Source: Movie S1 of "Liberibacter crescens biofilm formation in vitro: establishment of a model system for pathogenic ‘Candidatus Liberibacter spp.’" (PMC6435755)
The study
The authors use Liberibacter crescens, the only cultured species of its genus, as a laboratory stand-in for uncultured plant-pathogenic relatives carried by insects. They vary the culture medium and examine how the bacteria grow and interact with surfaces and with each other, in still batch cultures and under flow.

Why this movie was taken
To follow wild-type strain BT-1 over days in the main channel of a microfluidic chamber made of glass and PDMS (a silicone polymer). The medium is bBM7 + 0.75 mβc (a serum-free basal medium with 0.75 g/l methyl-β-cyclodextrin). A bacterial suspension was injected for one hour, then its inlets were clamped and fresh medium kept flowing at 0.25 µl/min, left to right in the image. Single panel, transmitted light (methods list phase contrast and Nomarski DIC, 40X objective), no fluorescent marker; grey relief is optical contrast. Images were acquired every 10 min. The printed clock runs from about 20:0x (last digit cut off) to 209:23, apparently hours:minutes. Scale bar 20 µm.

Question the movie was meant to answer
What do the bacteria do in the channel over time under constant flow, and how are they arranged?

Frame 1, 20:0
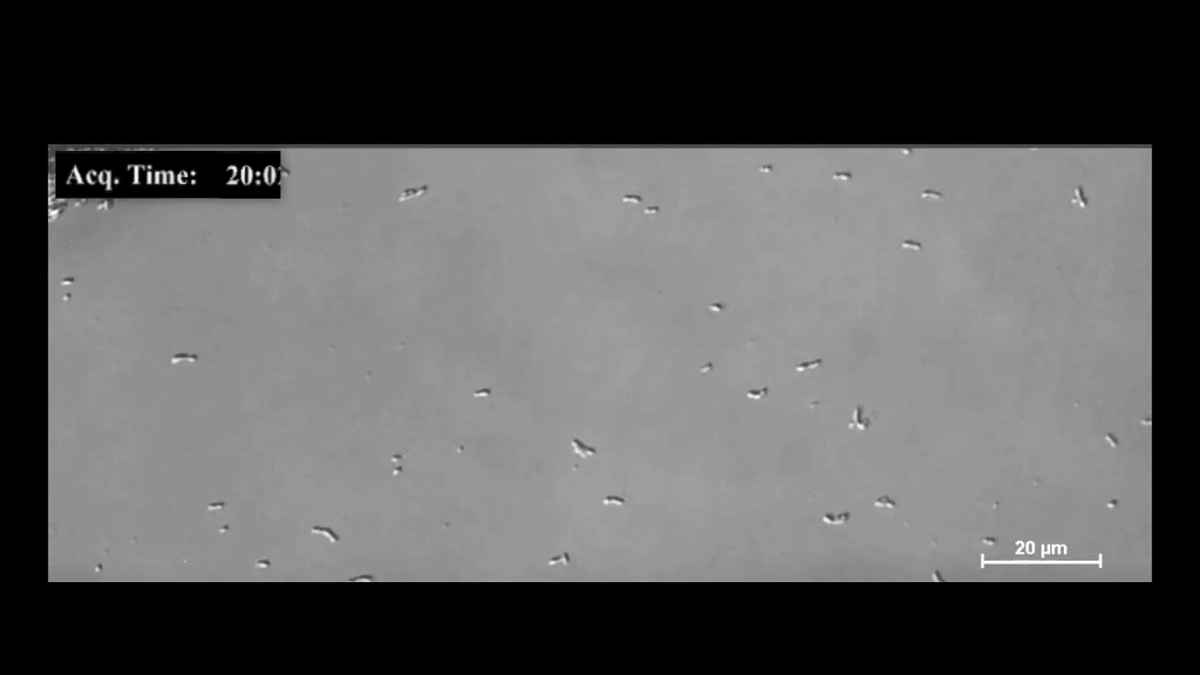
Liberibacter crescens BT-1, a slow-growing alphaproteobacterium with a reduced genome, is being tested for what it does on a surface under steady flow. The chamber sets up a simple selection: moving medium brings nutrients and carries away wastes and loose cells, so a population can build up only if cells hold on to the glass or PDMS and their daughters stay attached or settle again. The serum-free medium contains methyl-β-cyclodextrin, which can bind lipids and probably takes over part of serum's role by buffering fatty acids or sterols.

The clipped clock most likely reads about 20 minutes, since a figure with no hours field fits the start of a recording. The population is therefore at first attachment, before any growth: most bacteria are isolated short rods or end-to-end pairs and short chains, roughly 2–5 µm long, with bare surface between them. Many lie roughly along the flow, as expected if drag aligns anchored rods, though others are oblique. A few form bent or branched groups, which at this stage probably arrived already clumped. A denser cluster sits at the upstream corner, partly hidden by the clock. Lying in focus under flow suggests the cells are attached, but one frame cannot prove it, nor show growth. Later frames should separate division in place from recruitment of drifting cells.

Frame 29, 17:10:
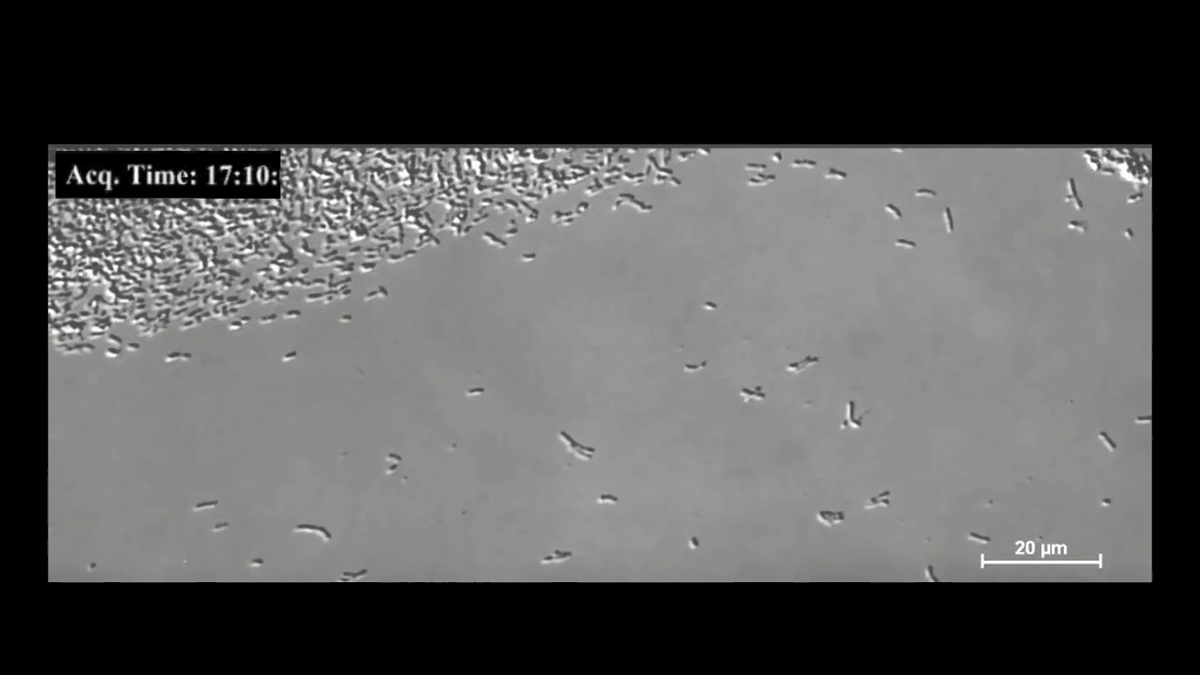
Hundreds of L. crescens cells reach this stretch of surface as a group and then hold on; the wedge was not grown here. It already fills the upstream corner at 1:00, and by 1:30 it extends tens of micrometres farther downstream along the channel, after which its front stops. Such a jump from a few rods within about an hour far outpaces division, so these cells were probably carried in from upstream and deposited, perhaps from the tail of the injected suspension. A smaller clump appears downstream by 2:40. The scattered rods mostly keep their places, which argues against a sliding sheet sweeping the surface.

From 3:20 to 17:10 the wedge's slanted front barely moves, and its outer rods lie roughly along the flow, so adhesion withstands the drag. Meanwhile some isolated cells slowly lengthen: the bent chain and the V-shaped group are clearly longer by the end. This suggests growth in place, with daughters staying joined, still too slow to expand the colony visibly.

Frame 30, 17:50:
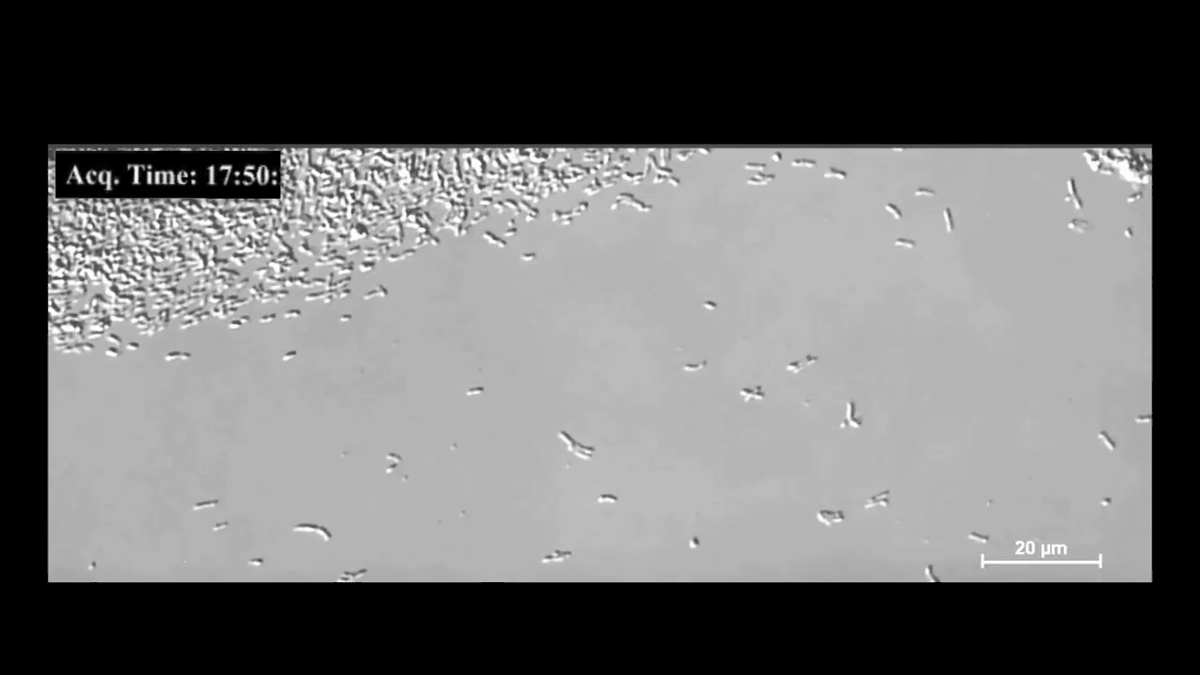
The L. crescens population holds its ground over these 40 minutes, with no clear growth, arrival or loss. Individual rods along the wedge's edge, including the pair lying just outside it, can be matched one to one, and the isolated chains and V-shaped groups keep their positions and angles. Drag is therefore not peeling or rolling even the exposed edge cells, which supports firm attachment, though the adhesive itself is not visible. The lack of visible lengthening fits a doubling time of many hours, so 40 minutes is probably too short to show growth. The wedge looks more open only because the illumination brightened; its cells have not thinned out.

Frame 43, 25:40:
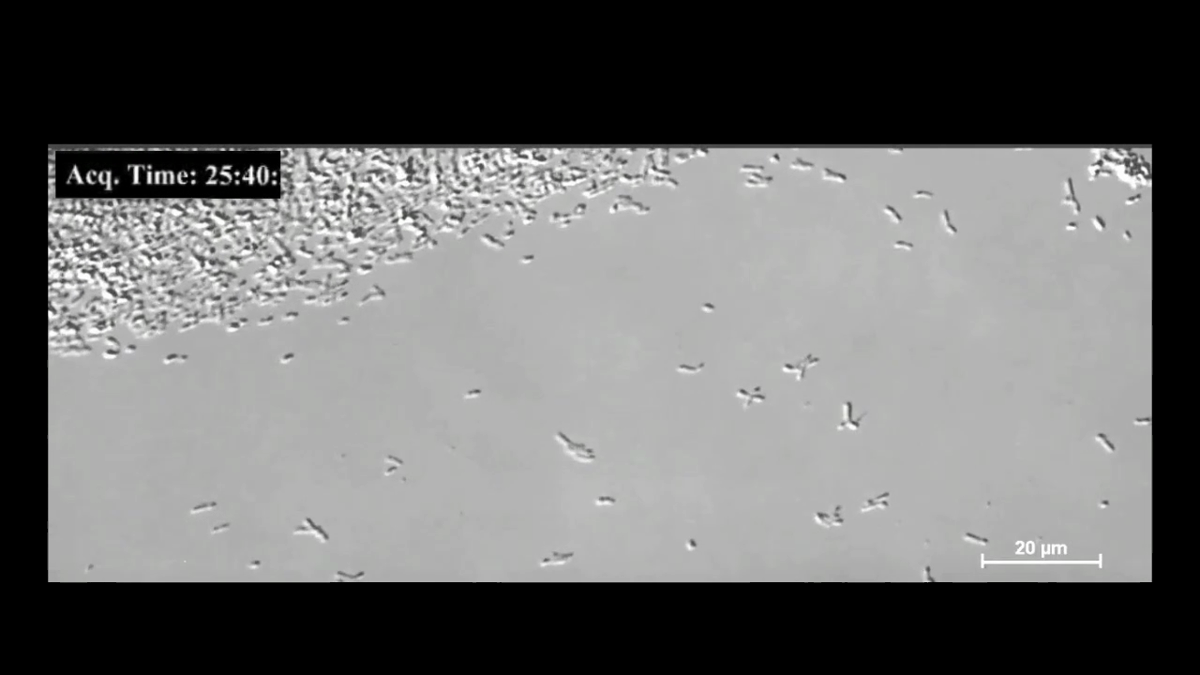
Attached L. crescens cells are growing and dividing where they sit, and the daughters stay together as branched groups. Over these eight hours the long curved chain near the lower edge keeps its place, then kinks and ends as a Y. It has probably parted at a division site, with the elongating halves pushed past each other while still held to the glass or to one another. A neighbouring pair in mid-channel likewise becomes a forked cluster, and a compact clump farther downstream opens into a V. Daughters that separate but remain stuck at a pole or side would give these shapes; true branching of a single cell is less likely.

A short rod also appears beside the downstream clump and remains there, either a settling drifter or a displaced daughter. The wedge's front and its outlying rods stay fixed, so any growth inside it is not yet pushing the margin outward. Adhesion outlasts division, but expansion remains slow.

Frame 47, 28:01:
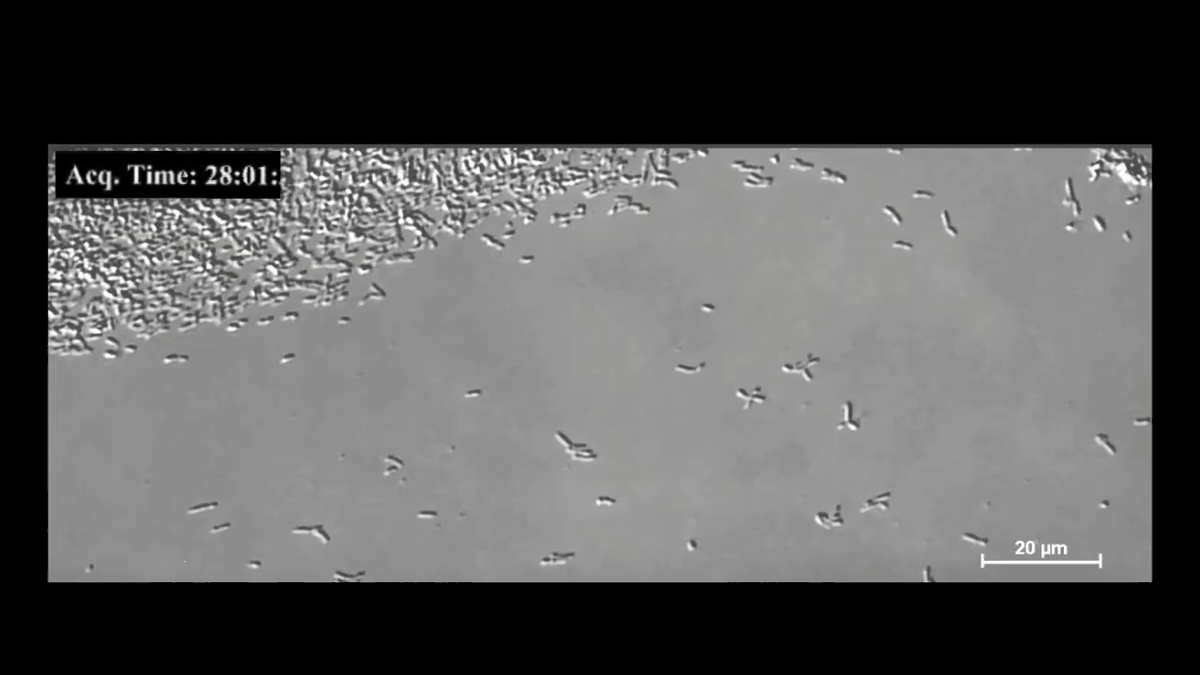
A single L. crescens rod takes hold on bare surface in the upstream lower part of the channel, and the wedge stays put. The rod is absent at 25:40, present by 26:10, and still in place at 28:01. With no cell touching that spot beforehand, it must have come from elsewhere, so attachment from the flow continues at a low rate more than a day after the inlets were clamped.

Its source may be local. In the same half hour the Y-shaped group about 20 µm upstream became a simple bent chain, so one arm either swung into line or broke free. A daughter shed there and caught downstream would explain both changes, but its travel was not seen; a drifter from farther upstream fits too.

Otherwise the margin rods and branched groups keep their positions. Two hours brings little visible elongation, consistent with slow growth, and the wedge's changing texture mostly follows illumination and focus.

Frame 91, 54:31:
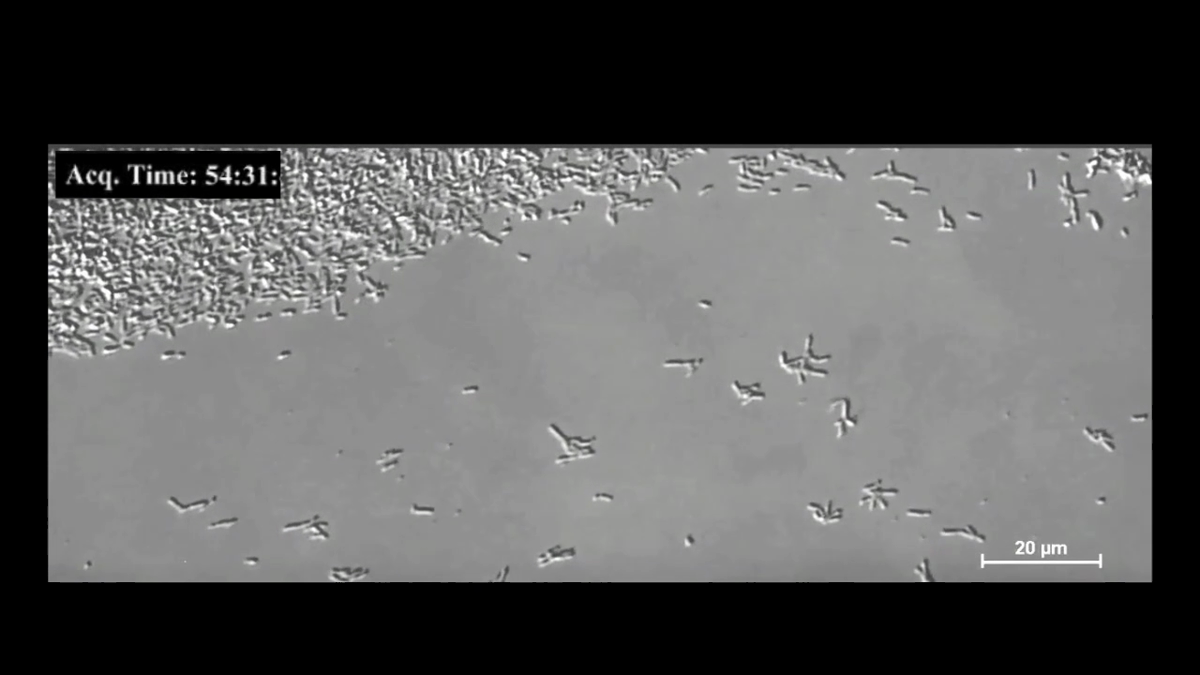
L. crescens is turning some of its attached founders into small radial clusters, while other cells hardly grow. Over about 26 hours the forked mid-channel group gains arms and becomes a star, and two small groups downstream near the lower edge open into a fan and a star. The arms appear one by one on groups already in place, which favours division with daughters pivoting outward but staying joined near a pole, although a captured drifter could add an arm. In related alphaproteobacteria, polar polysaccharide adhesins hold such rosettes together; a similar polar hold is only a guess here.

Growth differs between clusters: the mid-channel star slightly more than doubles its covered area, while its neighbours gain only about 30 to 80%. That implies doubling in roughly one to two days, slower than the 11–14 h reported for aerated liquid culture at 29–30 °C (PMC6803310), although crowding, capture and shedding all blur the figure. Several lone rods sit almost unchanged in the same medium, so they are probably dormant, damaged or lagging.

New rods and a chain also appear on bare surface, some between 50:21 and 54:31, so recruitment continues. The wedge gains splayed rods at its edge and gaps inside it partly close, but its front barely advances.

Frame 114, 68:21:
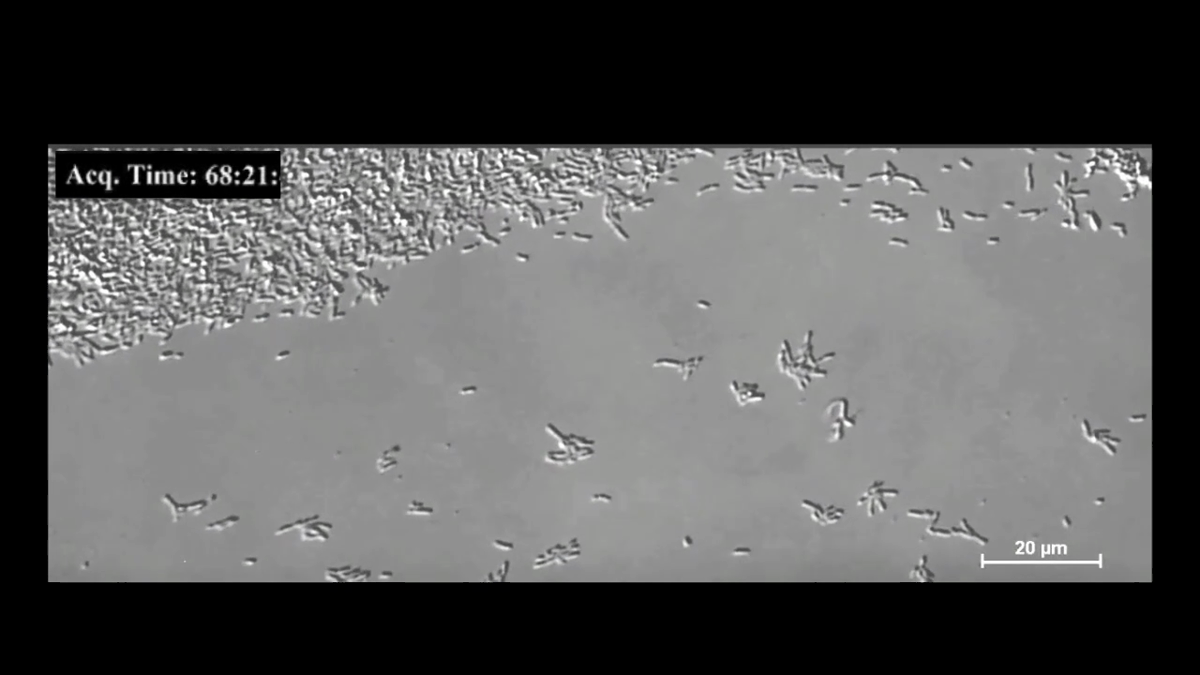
L. crescens is now adding cells by two routes at once, growth within anchored groups and capture of new rods. Over 14 hours the mid-channel star gains arms, the small cluster near the downstream edge splays into a fan, and two neighbouring groups near the lower edge, separated at 54:31, become linked by a zigzag of rods by about 61:51. Elongation and division with daughters pivoting probably closed that gap, though a captured rod could have helped. A forked group also lengthens on its upstream side, so drag does not dictate the direction of growth.

Several single rods appear on bare surface, most noticeably downstream of the wedge, where a loose, mostly flow-aligned row had built up by 66:01. Cells shed by the wedge and recaptured would explain this, but their origin was not seen.

The wedge's margin now pushes out slightly in places, by a cell width or two, as rods tilt outward. The pair just outside it remains nearly unchanged, reinforcing the cell-to-cell difference in growth.

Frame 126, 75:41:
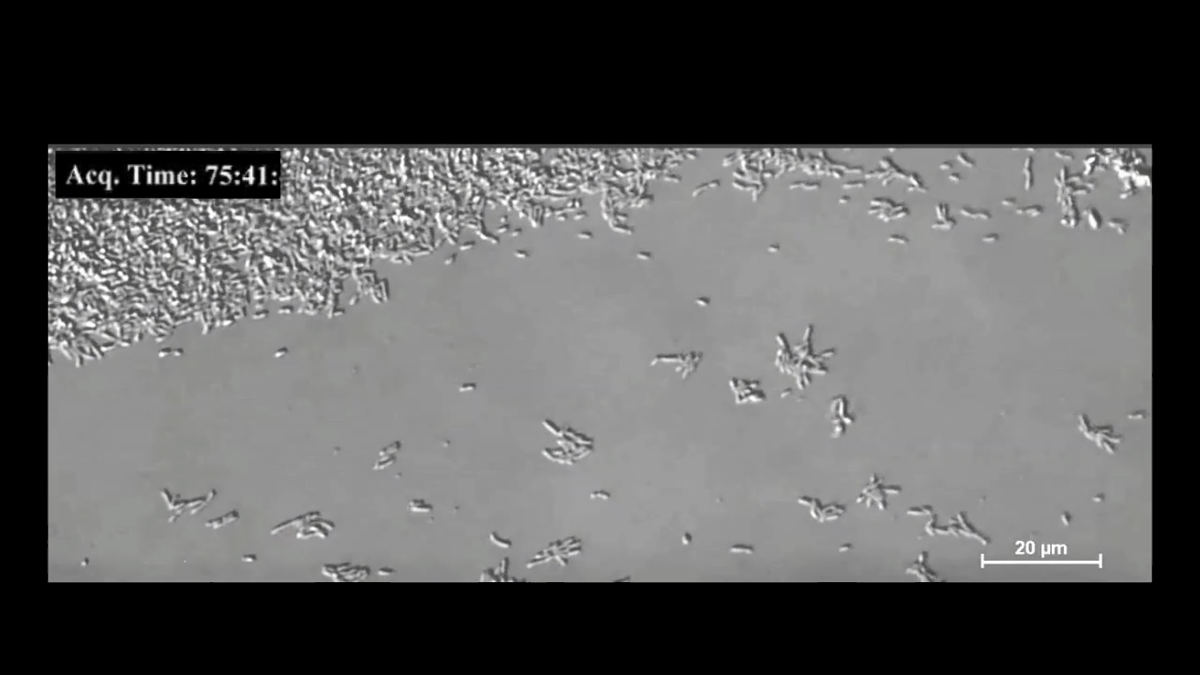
Anchored L. crescens groups keep growing slowly, but some rearrange in sudden steps. At the wedge margin, a splayed tuft becomes a block of nearly parallel rods between 70:51 and 72:01 and then holds that shape. The mid-channel hook below the star folds its arms together between 69:41 and 70:51. Both shifts are far too quick for growth that takes a day or more to double a cluster. Elongation probably builds strain in joined cells until a division site or contact gives way, and neighbours then swing side by side; drag or the loss of one rod could do the same.

Elsewhere the change is gradual: the mid-channel fan gains parallel rods, and a single rod near the lower edge lengthens and bends.

Recruitment also continues. One rod settles downstream of the wedge by 70:51 and another farther along by 75:41. The wedge front otherwise stays put, and the rods just outside it still look unchanged.

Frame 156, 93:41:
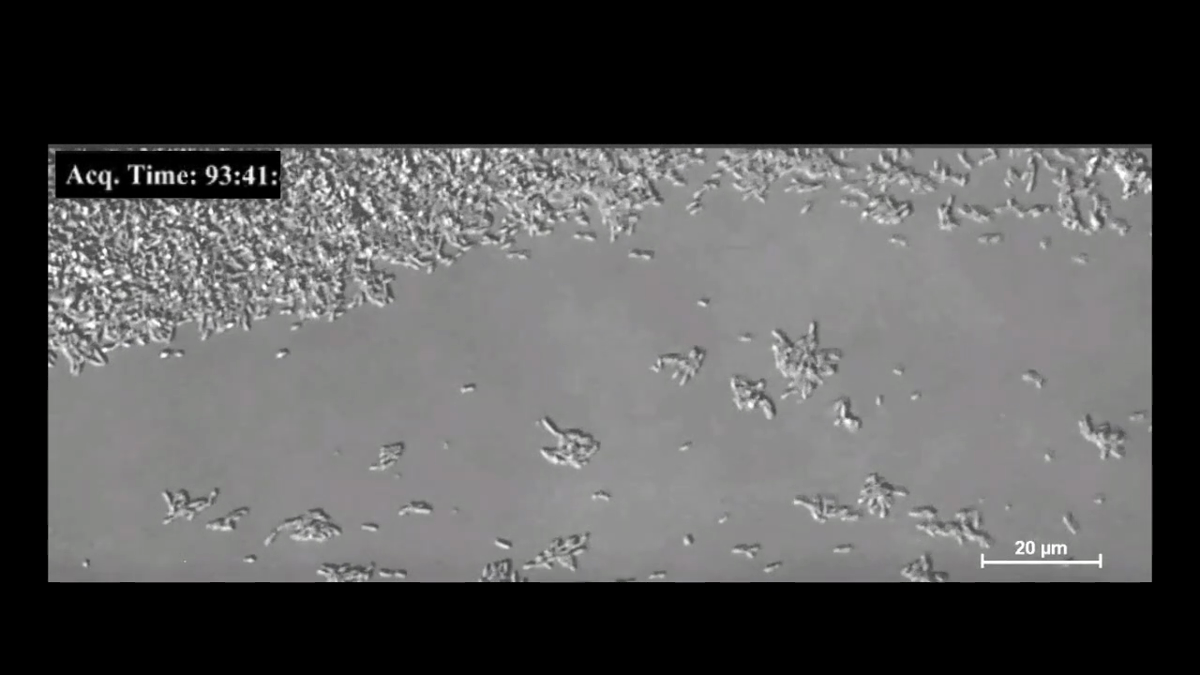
Attached L. crescens groups are filling in as they grow, turning from open stars into compact microcolonies. Over 18 hours the gaps between the mid-channel star's arms fill with rods, and the star near the lower edge and the fan at the downstream edge thicken the same way. Daughters that stay attached wedge between older cells, and some may now overlap out of the surface plane. The wedge's interior also looks finer and more crowded, but a focus shift could contribute; its front barely moves.

Two single rods beyond the wedge visibly lengthen, so some lone cells do grow, while the pair outside the upstream margin still does not.

Attachment is reversible for some cells. An isolated rod downstream of the wedge vanishes by about 81 h, while others settle on bare surface. The hook below the star swings its lower part to one side soon after 90:41. One of the short rods just downstream was there shortly before that change and another appears only by 93:41, so at most the later one could have been shed by the hook, and capture from the stream explains both equally well.

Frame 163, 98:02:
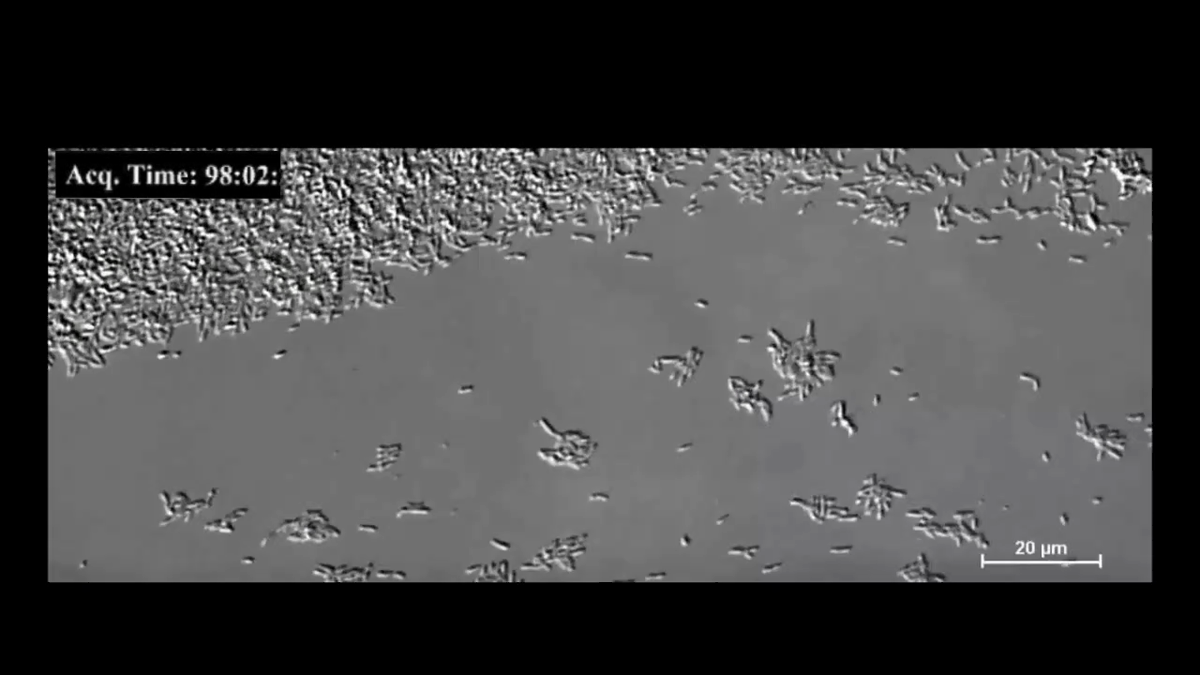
The L. crescens population mostly holds its arrangement over these four hours, a small fraction of the one to two days that clusters need to double. The stars, fans and wedge-edge rods keep their places and outlines, so adhesion and cell-to-cell contacts still resist the drag after four days of flow. The pair outside the upstream margin again shows no growth.

Small changes occur among the sparse cells. The lone rod downstream of the mid-channel star now lies as a clear bend, as if two daughters are hinged at a division site. Near the downstream lower edge, an oblique rod switches between full length and a short stub: short by 95:32, long again at 97:22, short once more at 98:02. A cell that had lost a daughter could not regain its length so fast, so the rod is probably held by one pole and tilting up from the surface and back, which shows that some contacts act as loose tethers.

The finer, more crowded wedge interior seen at 93:41 was probably mainly optical, because its coarser texture has returned without visible cell movement.

